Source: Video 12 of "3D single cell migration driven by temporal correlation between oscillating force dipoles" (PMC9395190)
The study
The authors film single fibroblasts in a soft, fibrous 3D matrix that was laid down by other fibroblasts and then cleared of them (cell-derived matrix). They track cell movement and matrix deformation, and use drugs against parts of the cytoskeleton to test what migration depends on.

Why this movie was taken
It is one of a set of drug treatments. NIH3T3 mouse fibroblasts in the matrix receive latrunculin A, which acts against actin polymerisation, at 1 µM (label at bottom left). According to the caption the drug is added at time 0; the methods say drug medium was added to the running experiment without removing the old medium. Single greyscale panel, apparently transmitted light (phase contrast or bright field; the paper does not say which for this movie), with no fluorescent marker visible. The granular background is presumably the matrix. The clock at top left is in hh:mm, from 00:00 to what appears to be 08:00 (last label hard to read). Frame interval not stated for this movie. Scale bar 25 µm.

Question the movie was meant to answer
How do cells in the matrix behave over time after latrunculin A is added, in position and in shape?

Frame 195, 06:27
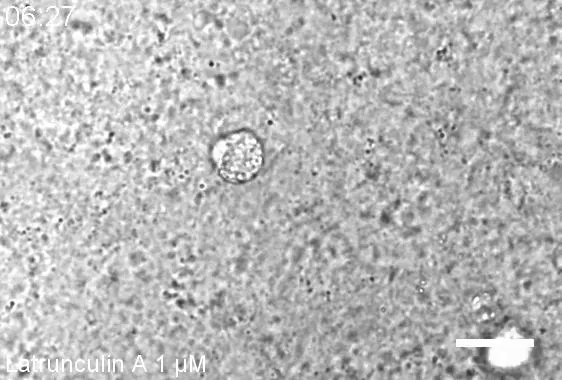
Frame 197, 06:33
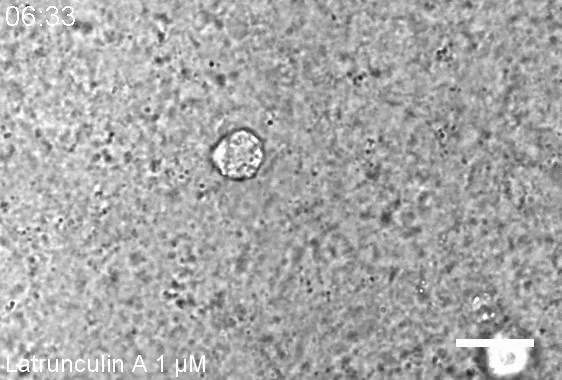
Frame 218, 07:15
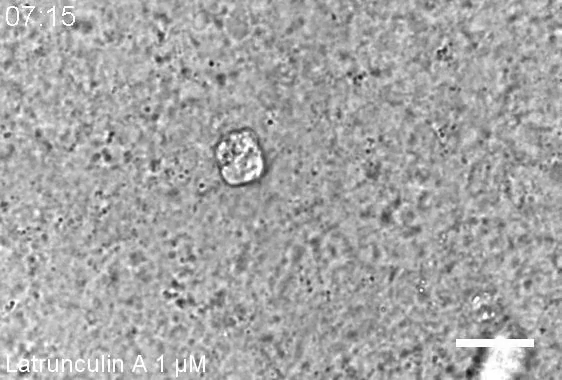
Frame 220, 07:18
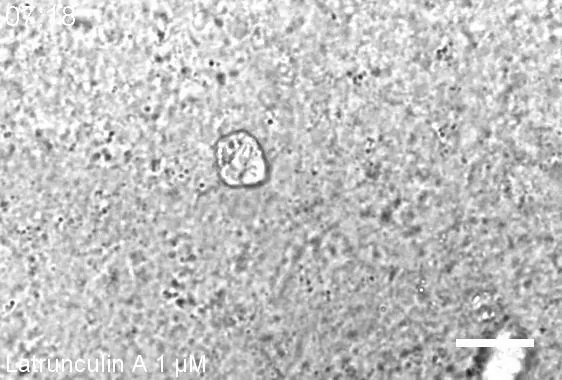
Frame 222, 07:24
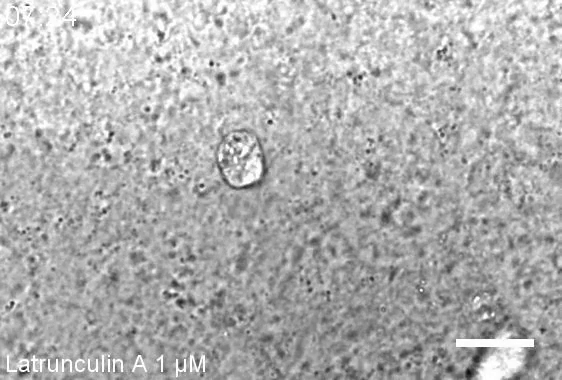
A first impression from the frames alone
A slow bulge travels around the cortex of a cell more than six hours into 1 µM latrunculin A. Seen in frames: the smooth lobe present on one flank at 06:33-06:36 is largely reduced by 06:51. By 07:06-07:15 the protruding part lies at the lower, opposite end. My denser notes follow it through intermediate positions over about a third of the circumference in half an hour, while the granules roughly keep their angular positions. Established: bleb-like lobes that circle the periphery (circus movements) and contraction waves are known in other cells, and both normally need an actomyosin cortex. Inference: some contractile cortex survives or has re-formed, and a weak zone moves through it. A slow relay of rupture and repair fits better than whole-cell rotation. The background does not predict organised cortical dynamics under a drug meant to remove actin filaments.

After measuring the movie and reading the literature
A bulge circles an actin-drugged rounded fibroblast
In one rounded fibroblast, more than six hours after an actin-blocking drug, the place where the cell bulges shifted step by step almost halfway around its edge in under an hour.

What cannot be settled comes first. The movie has no actin, myosin or membrane marker and one image per 3 min, so the cause of the bulge is untested, and my test of whole-cell rotation was inconclusive. The claim below rests on 1 cell and 1 clear event.

Latrunculin A rounds this fibroblast within about an hour, and the paper uses the movie only to say that migration stalls. The cell is not inert. After removing 80 repeated frames I traced its outline in the 3-min images. At 05:00-05:39 it is nearly round, with no point more than 0.7 um beyond the mean radius. Later a granule-poor lobe stands on the left flank and reaches 3.1 um at 06:45; its site then moves through the bottom to the lower right by 07:21. The shift is 154 degrees in 54 min, with 14 of 18 steps one way, 3 zero and 1 against, and it is stable over nine analysis settings. Shuffled frames never score as high, 0 of 500, so bulges at unrelated sites are rejected. The first reader's observation is confirmed.

The sense of direction is weaker. If neighbouring steps are flipped together in 9-min blocks, p is 0.031, and in 18-min blocks 0.25; six consecutive windows have mixed signs. The order breaks after 07:21, and two lobes coexist near 03:40-04:06. An earlier lobe at 05:51-06:18 moves the same way but is separated by nearly round outlines. A run of blebs with short memory of the last site therefore remains a serious rival.

The claim that granules keep their angle is only weakly supported. Zero rotation matches better than rotation with the bulge in 5 of 8 large steps, and most matches are near the level of unrelated images. Rolling out of plane is not testable. Drift is below one pixel.

My best reading is a slowly shifting bleb-prone zone in a softened cortex, about 55%. Surviving contractility, rupture and repair are inference.

No other movie uses latrunculin, so repetition is not testable. The paper neither reports nor plots this: Figure 4-figure supplement 1e shows rounded cells and confined tracks, and Figure 4d leaves latrunculin out. The nearest opened paper shows contraction waves round mouse blastomeres, made more frequent by 100 nM latrunculin A. So the idea that this drug must abolish cortical dynamics is too strong. What is left as new is the slow single bulge, the late onset and the 1 uM dose in a fibroblast: a modest new case of a known kind.

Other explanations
1. Independent blebs with short memory of the last site, the run in one direction being chance, about 22%. For: block sign-flip tests weaken to 0.031 and 0.25; net direction varies over six windows; late jumps; at about 03:40-04:06 two lobes coexist. Against: 14 of 18 steps one way; fully unrelated sites rejected.
2. Whole-cell rolling or rotation, about 15%. Tests inconclusive: over 8 steps of at least 8 deg, zero rotation matched the granules better than rotation with the bulge in 5 of 8 (mean correlation 0.47 v 0.42), and better by the widest margins in the two best-matched large steps (06:48-06:51: 0.59 v 0.30; 06:57-07:00: 0.55 v 0.45). But unrelated image pairs reach 0.43 on average, granules do lean the same way (mostly -2 to -10 deg per step), and out-of-plane rolling is not testable. In the 4 matchable pairs within 06:27-07:21 granules turn -26 deg, bulge -62; in one of the 4 the granules turn more than the bulge.
3. Aliasing of a faster circling bleb: a variant of the main reading; not excluded at 3 min, would make speed and direction wrong.
4. Passive swelling, dying cell or matrix push, about 6%. For: projected area rises from about 1650-1750 to 2000-2200 px. Against: near round again at 07:48-08:00, no lysis seen.
5. Imaging artefact, about 2%: repeats removed, drift at most 0.75 px.

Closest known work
Nearest, opened: PMC8982894. Periodic cortical contraction waves travel around mouse blastomeres; 100 nM latrunculin A increases the share of 2-cell embryos showing them and shortens the period to about 100 s. Same: shape waves round rounded cells, made more visible by latrunculin softening. Left as new: a single slow bulge (about 0.4 um/min) in a fibroblast in matrix, over 6 h into a 10-fold higher dose.
PMC6056535 (opened at search words): weakened cortex after abLIM1 depletion in RPE1 gives bleb cycles; no circling in the passages read.
PMC9337749, bleb review (opened at search words): no hit for circus or latrunculin.
PMC7028084 (opened at search words): Arp2/3 loss in T cells and blebbing; no circling found.
PMC10778383, PMC5532237, PMC4632591: abstracts only; bleb frequency, site choice, retraction model.
Recalled, not tested: circus movements in embryonic cells; shape oscillations of non-adherent fibroblasts.

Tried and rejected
- Absolute radius maximum alone: flips pole when the cell is elongated, so a continuous path was used.
- Granule correlation as proof against rotation: not conclusive, 5 of 8 large steps and most values near the unrelated-pair level. My first draft leaned on six selected pairs, two of them after the ordered part; withdrawn as a main argument.
- A fixed sense of circling over the movie: rejected, windows differ in sign.
- Earlier moving lobe (03:06-04:51) as an independent second circulation: some windows beat shuffling (03:45 window, 0 of 200), but net only -34 deg and two lobes coexist.
- One unbroken 280 deg turn from 05:48: path can be forced, but the outline is nearly round in between.
- Bright body at lower right as a second cell: out of focus, saturated, crosses scale bar and edge.
- Drift and repeated frames as cause: rejected.
- Literature searches for fibroblast cortical waves returned mostly brain-cortex papers, so no exact match is weak evidence.

